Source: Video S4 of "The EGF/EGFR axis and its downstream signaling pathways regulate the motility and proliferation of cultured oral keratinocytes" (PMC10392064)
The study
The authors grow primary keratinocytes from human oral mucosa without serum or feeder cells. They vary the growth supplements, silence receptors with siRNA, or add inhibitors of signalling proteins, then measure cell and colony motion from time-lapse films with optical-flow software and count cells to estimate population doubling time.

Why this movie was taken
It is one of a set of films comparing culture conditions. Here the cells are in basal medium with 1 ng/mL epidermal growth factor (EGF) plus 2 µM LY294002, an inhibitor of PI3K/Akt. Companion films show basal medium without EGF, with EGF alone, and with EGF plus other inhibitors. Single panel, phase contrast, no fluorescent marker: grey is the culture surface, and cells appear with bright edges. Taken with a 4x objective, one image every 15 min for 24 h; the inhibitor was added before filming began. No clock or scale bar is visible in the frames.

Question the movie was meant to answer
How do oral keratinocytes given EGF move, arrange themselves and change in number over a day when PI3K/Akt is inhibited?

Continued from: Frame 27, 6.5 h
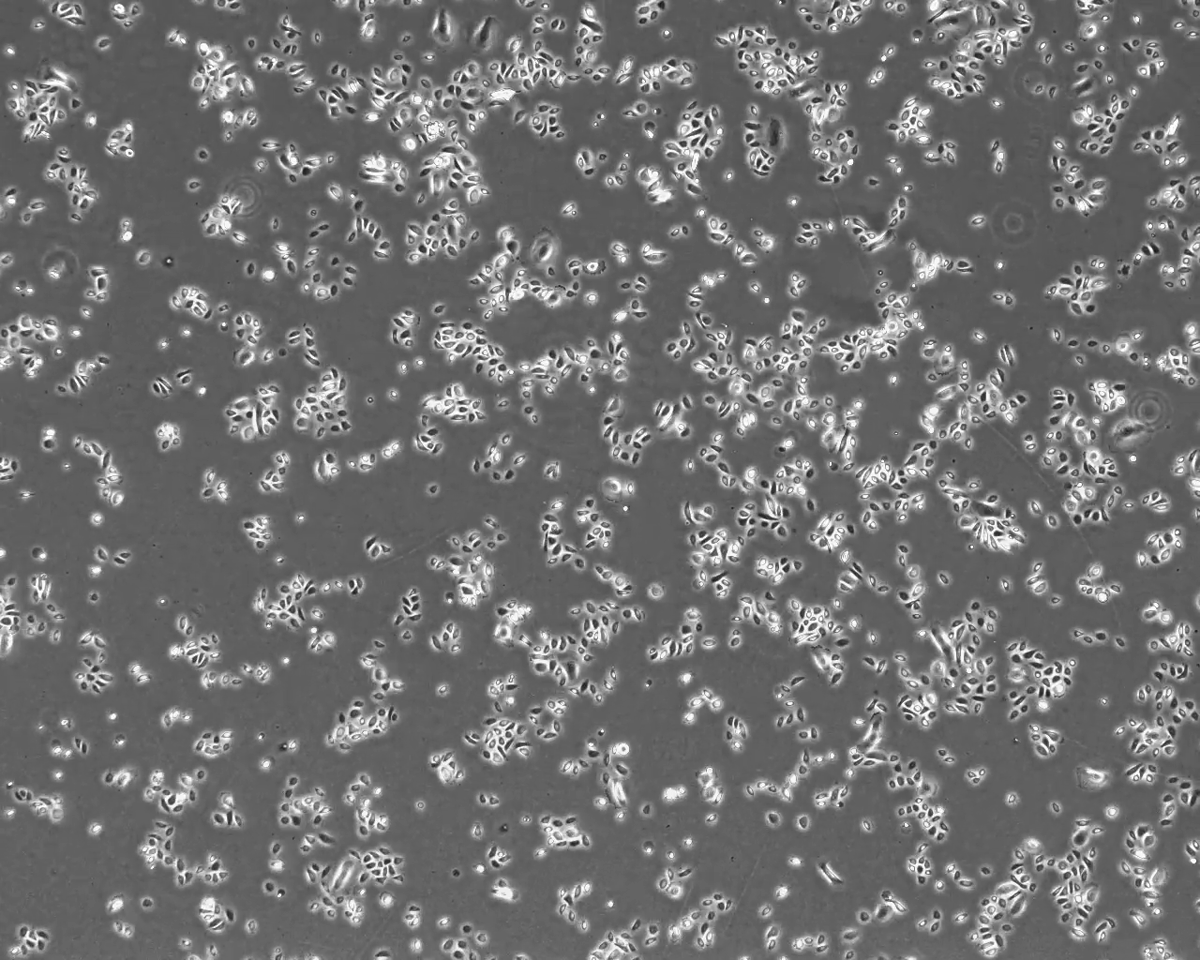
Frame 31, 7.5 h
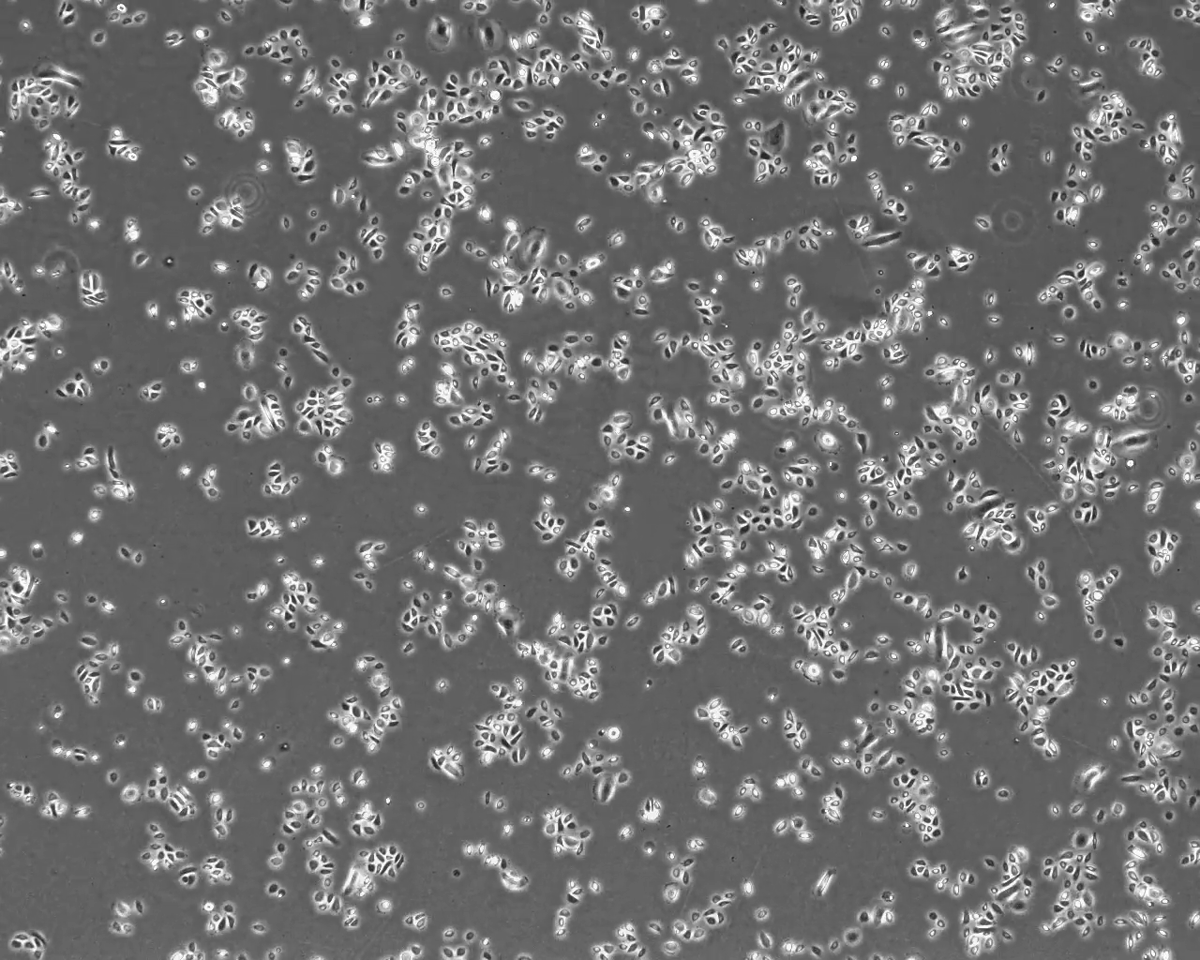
The large, spread keratinocytes switch between elongated and disc-like forms while small cells around them keep changing partners. Just right of centre, an elongated large cell broadens from 7.0 h into a disc with a bright central body and flat rim, and small cells move away from it. Another, below a compact cluster, also becomes a disc. Conversely, a broad cell left of centre narrows and lines up with small cells to form a column reaching toward the island below. Losing polarity while retaining a flat rim suggests protrusion spreading around the whole edge, though partial retraction is possible; with no daughters visible, mitosis is not supported.

Small cells look different when they do divide: near the top, one stays a small, tight ball from 6.5 to 7.0 h, pinches at 7.2 h and gives two daughters by 7.5 h. The compact cluster above the second disc loosens after 7.0 h, whereas the island near the top links up again with cells to its left. Joining and dispersal thus remain reversible under 2 µM LY294002, with contacts probably still not maturing into stable junctions and no slowing yet.

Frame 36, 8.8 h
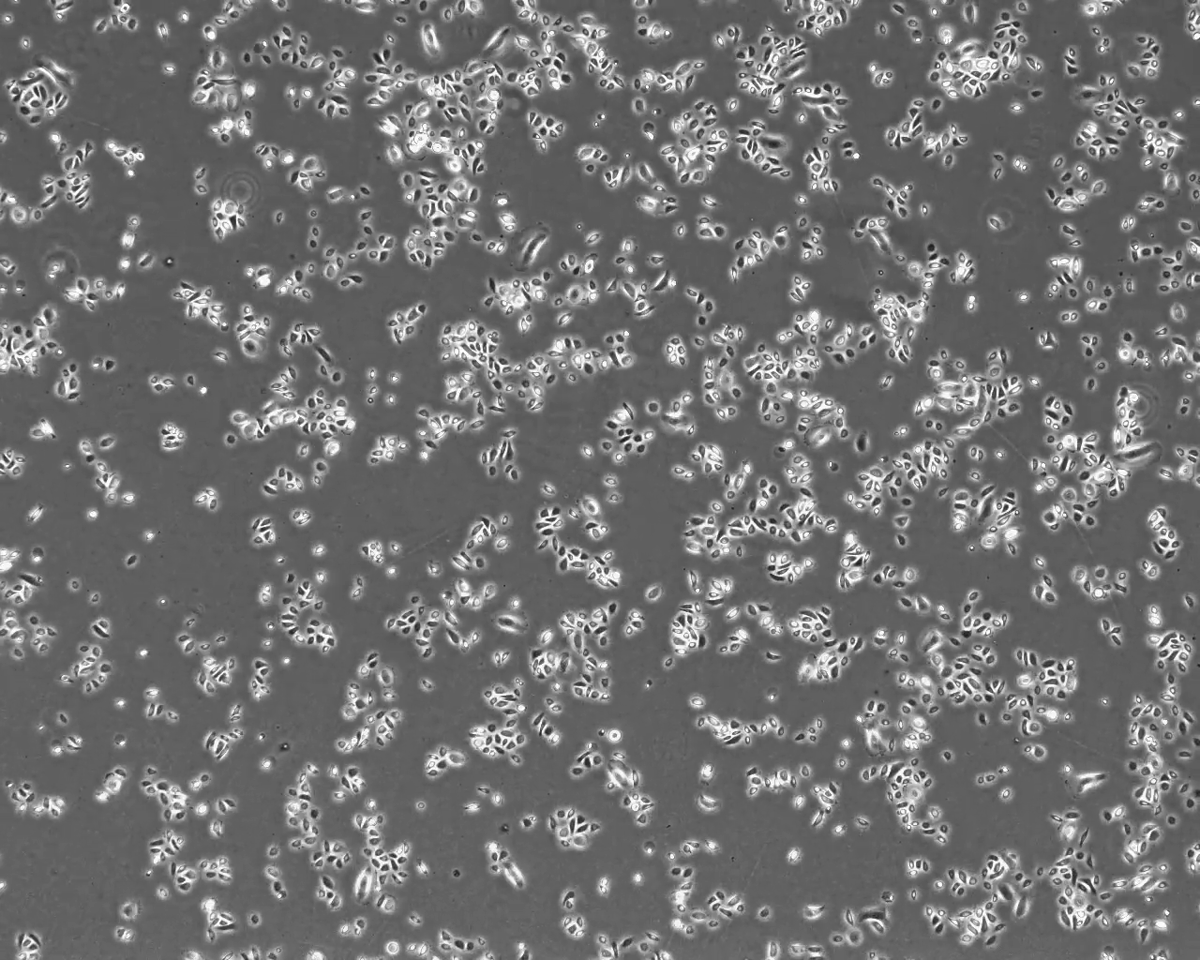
The keratinocytes are gathering locally: in the lower right half, the open network around the loosened central island resolves into several tight clusters with clear lanes between them, a change well under way by 8.2 h and complete by about 8.5 h. Cells probably pull on the neighbours they still touch while sparse links between groups fail, so compaction and fragmentation can come from the same traction. Gathering is not general, however. Just below, a compact group instead strings out into a row, while left of centre two islands join into one band.

Large cells again prove reversible. The disc below the former compact cluster is no longer distinct by 8.8 h, and an elongated large cell lies near its place, probably the same one. Near the top, two flat large cells give way to bright-edged spindles. Polarity can thus probably be regained under 2 µM LY294002. Proliferation continues beside this: in the right half, a lone cell rounds up by 8.2 h, pinches at 8.5 h and leaves two daughters by 8.8 h.

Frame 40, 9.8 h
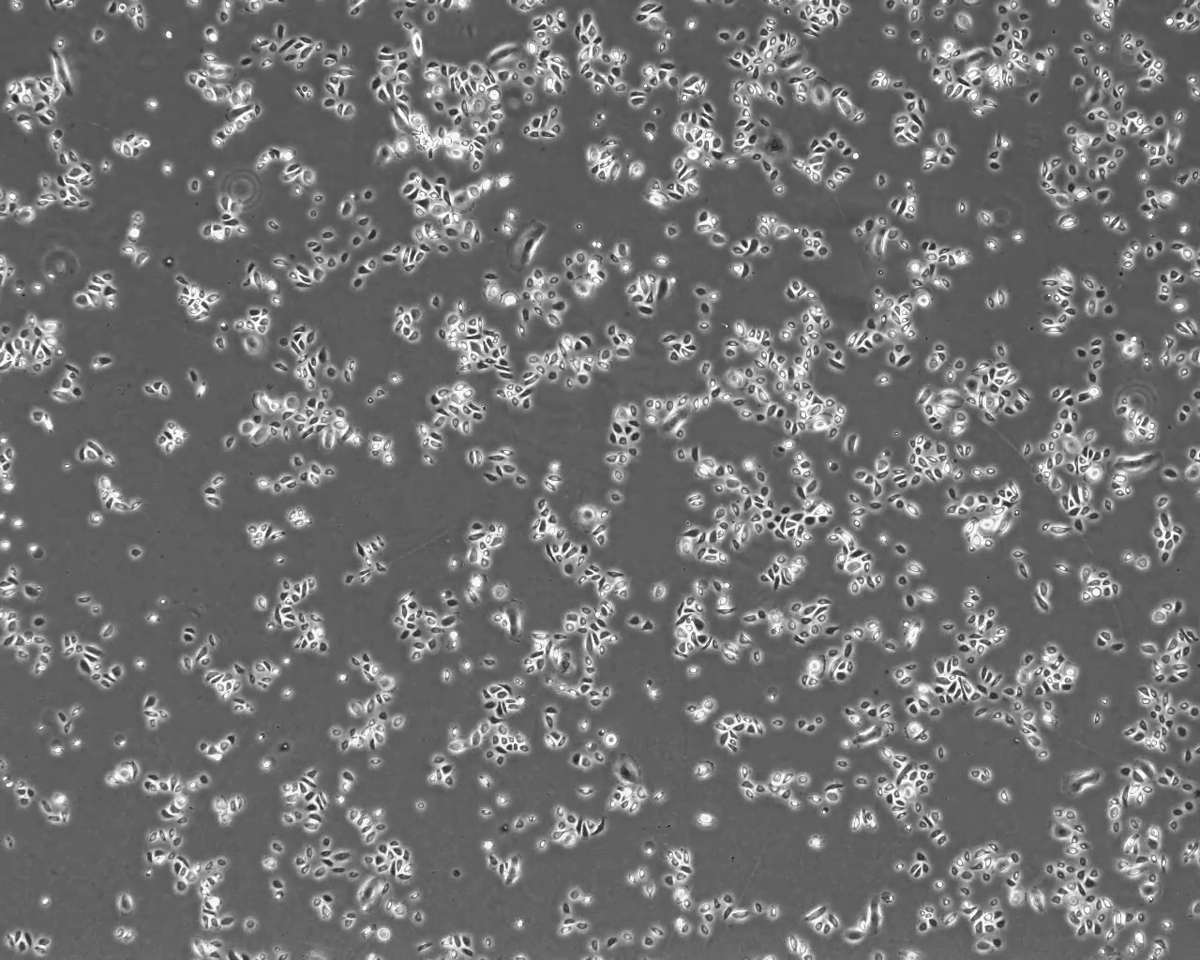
The keratinocytes again join and split at once, and here large and small cells partly sort apart. In the right half, an island of elongated large cells bordered by small ones stays together until 9.5 h; by 9.8 h most of its small cells have drawn into a tight cluster on one side, leaving the large cells beside it. Differences in adhesion or speed between differentiating and proliferative cells could do this, but one island could also separate by chance. To its left, loose groups merge into a broad island that links through a row of cells to a chain on its far side. The oblique island below stretches, then loosens.

Near the top, an elongated large cell starts to flatten at 9.0 h, is a broad disc with a dark centre by 9.2 h and keeps that form to 9.8 h, so spreading can occur within about half an hour under 2 µM LY294002. In the upper left island, by contrast, a large spindle emerges at the edge. Just above and right of centre, a cell rounds at 9.0 h, pinches at 9.5 h and is two daughters by 9.8 h, so division continues too.

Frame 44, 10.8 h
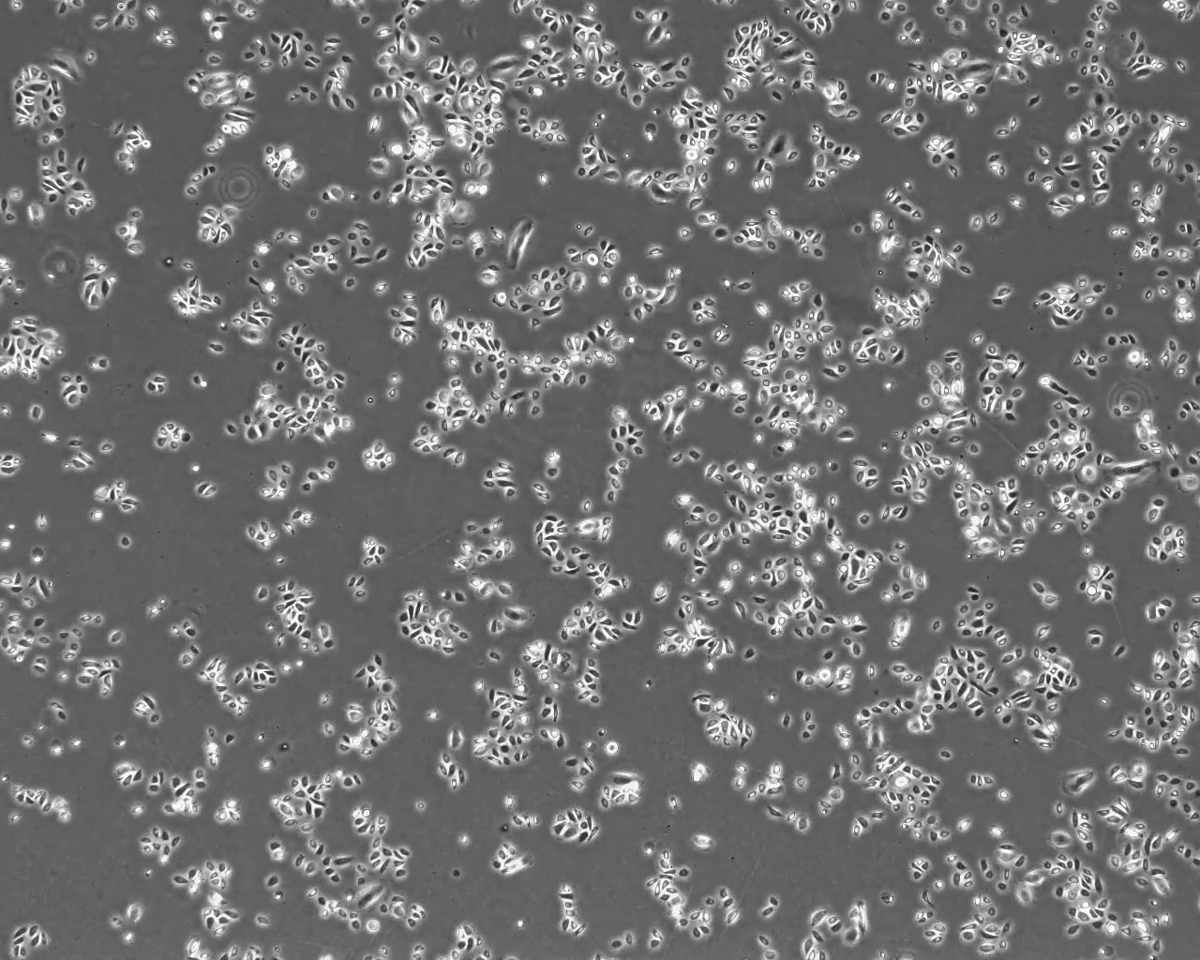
The keratinocytes break an existing bridge while forming another, so traction keeps outrunning contact strength. The row I described between the broad island and the chain on its far side still connects at 10.5 h, but by 10.8 h it has parted on both sides of its large spindle cell. Near the top, by contrast, a small group docks onto a neighbouring column by about 10.2 h, then links with a rounded group to form a curved arm. The tight small-cell cluster beside the large cells has also loosened, so the sorting I suggested at 9.8 h was at most transient.

The broad, dark-centred cell near the top narrows from about 10.2 h and is a slanting spindle by 10.8 h, while the large cell left of it draws in its ruffled flank. Spread cells thus probably repolarise by retracting their sides, and this remains possible under 2 µM LY294002. Within the largest lower island, a cell rounded at 9.8 h pinches at 10.2 h and gives two daughters by 10.5 h, so its islands grow from inside as well as by merging.

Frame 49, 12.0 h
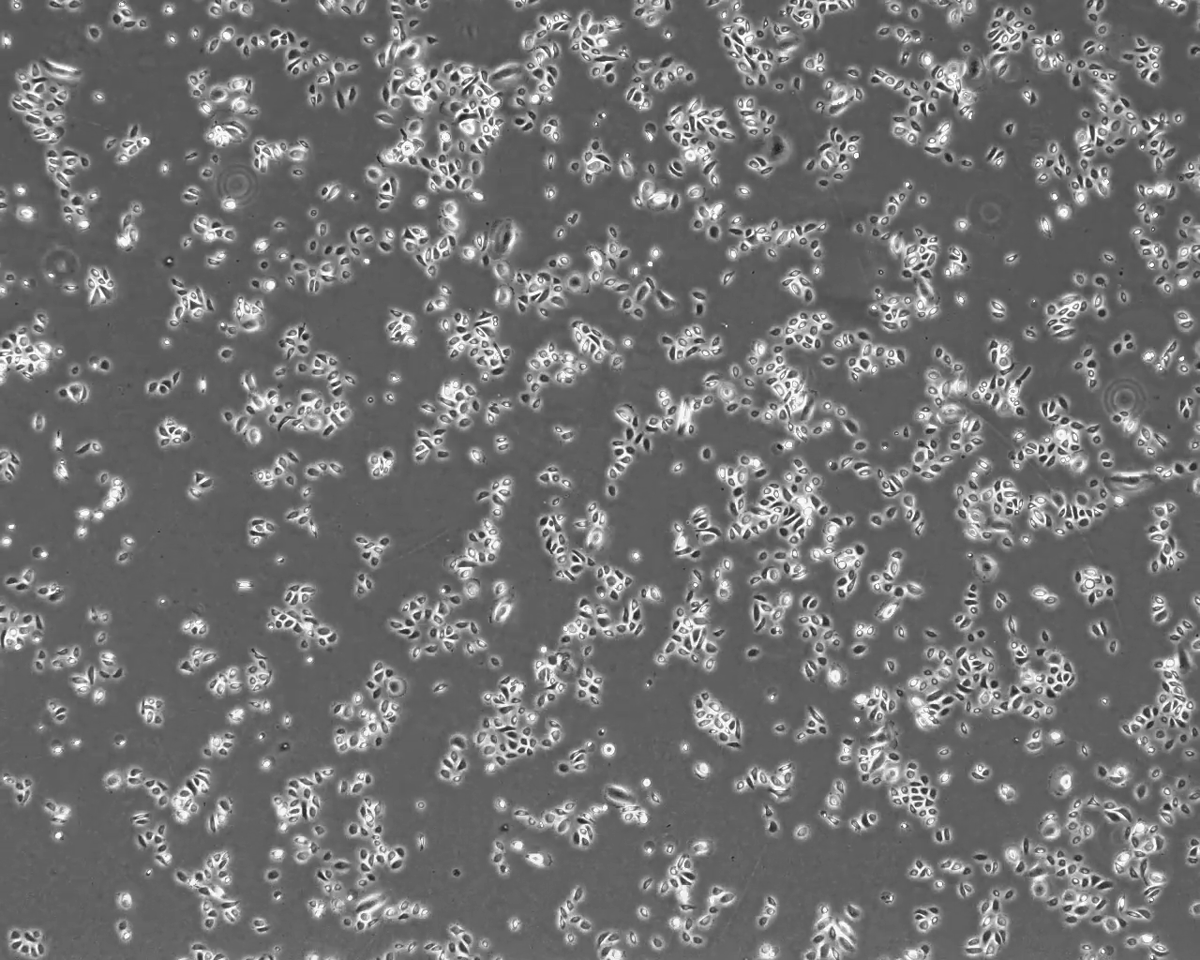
The keratinocytes continue to break and rebuild contacts, with links failing in some places as they form in others. Near the centre, the row joining several groups at 10.8 h has separated into compact clusters by 12.0 h, and the curved arm near the top has split into a tight island and a smaller group below. Just left of centre, however, two separate groups connect into a column. This again suggests cells pulling against contacts that probably never mature into stable junctions.

In the right half, a slender, club-shaped cell with a rounded bright end moves to the neighbouring cluster and docks there by about 11.5 h, remaining elongated. It shows single-cell migration feeding island growth, though whether it crawls or is pulled in is unclear. The slanting spindle near the top becomes shorter and broader, so its polarisation was also temporary.

Halfway through filming, 2 µM LY294002 has stopped neither migration nor proliferation. Near the top, a rounded cell pinches at 11.0 h and is two cells by 11.2 h, and the population is now larger than at the start by roughly a fifth.

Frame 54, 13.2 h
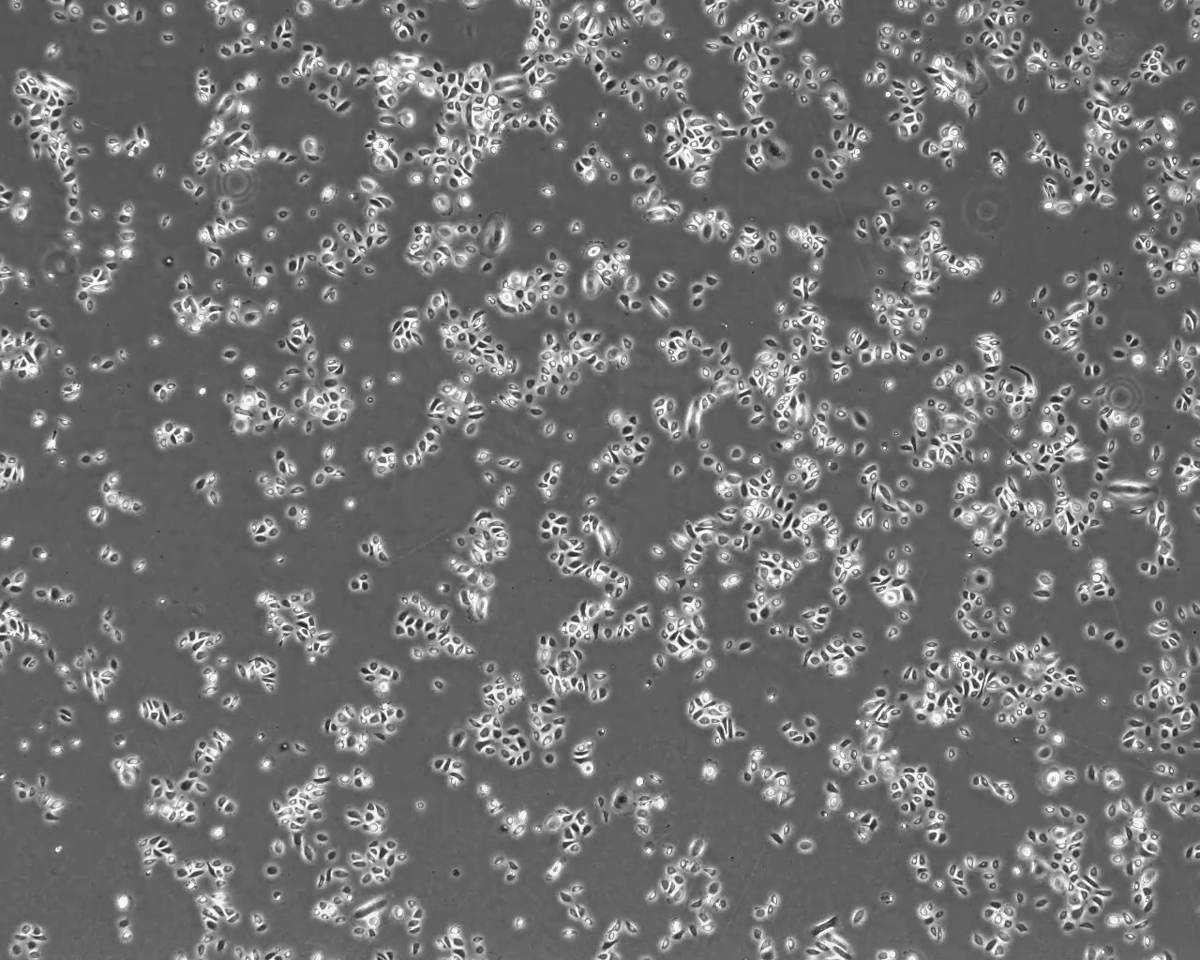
The keratinocytes open up one crowded island while small groups inside it tighten, so dispersal and compaction happen within a single population. Right of centre, the dense island is already spreading by 12.5 h; by 13.0 h its cells form loose arcs around a compact cluster at the lower side. Cells on its outer flank briefly line up as an oblique file from 12.5 h, then shorten it by 13.2 h. Neighbours probably pull one another into line until a weak contact gives way. Elsewhere, left of centre an arc breaks into two clumps, while near the upper left two groups join into a column.

A slender, dark cell, probably the one that docked by 11.5 h, pivots and finally bends while its rounded end stays at the cluster, as if tethered there. A large spindle left of the opening island stays elongated and nearly in place, so polarity is not always brief or tied to fast migration.

At similar local density, cells now move roughly 10–20% more slowly than in the first hours, so crowding alone does not explain the decline. Division goes on: right of centre, a cell pinches at 12.8 h and is two by 13.0 h.

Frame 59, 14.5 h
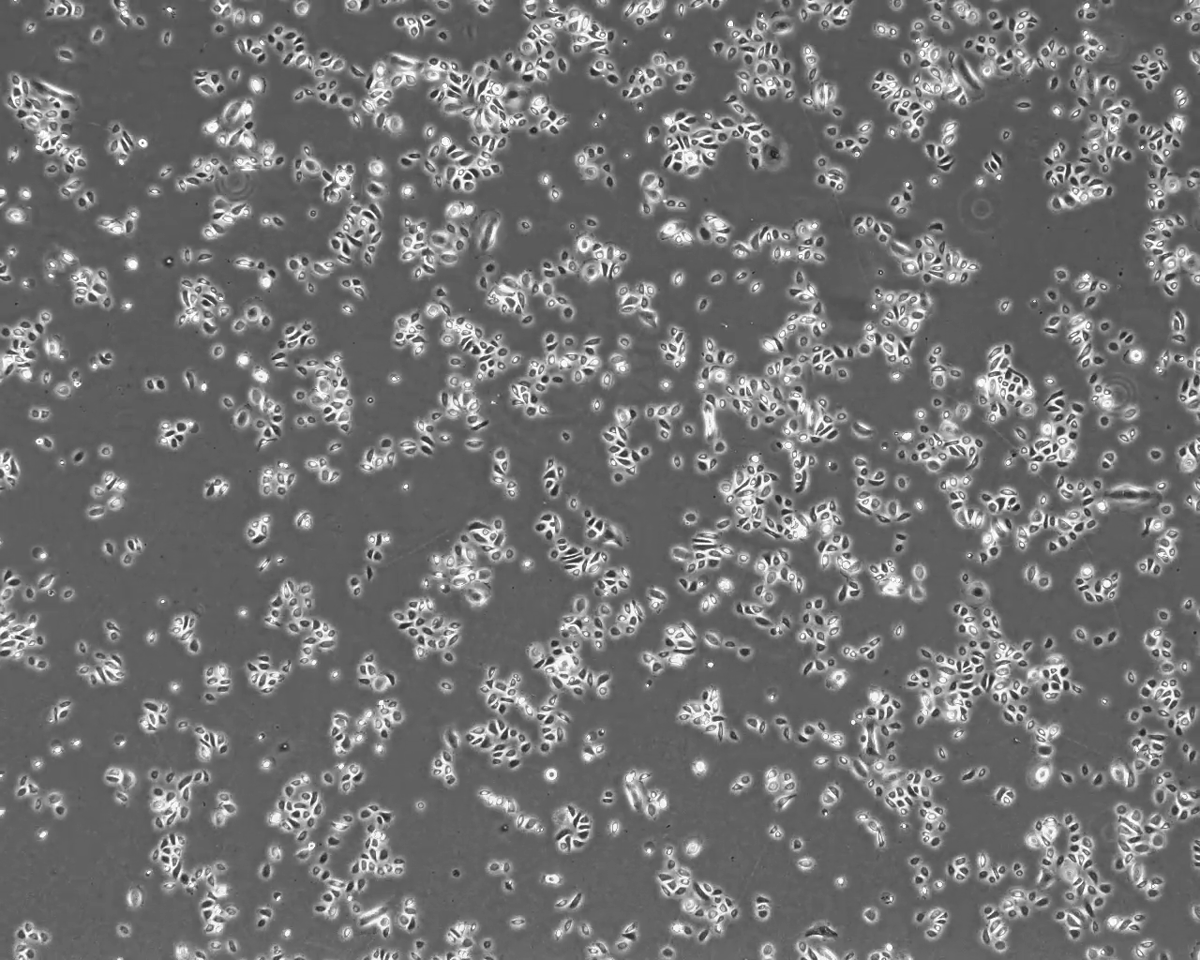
The keratinocytes gather tightly in some places and let go in others. Near the upper right, scattered cells draw into a rounded cluster by about 14.0 h that lasts to 14.5 h. Near the centre, one group compacts by 14.0 h, while the cluster below it holds until then and afterwards loosens into an open strand. Neighbours in similar surroundings doing opposite things again favours local traction and adhesion over a dish-wide signal.

The bent, slender cell stays at its cluster throughout, curving along the margin as small cells close in on its inner side, with its rounded end still anchored. The large spindle left of the opened island remains narrow and upright, and some smaller cells left of the compacting group stack in parallel, perhaps aligning through lateral contact.

The large spindle near the right edge lengthens and flattens almost in place, so shape can change with little migration. Remodelling persists under 2 µM LY294002, though more slowly than early in filming. Cells still divide: below and right of centre, one rounds at 13.5 h and is two daughters by 14.0 h.

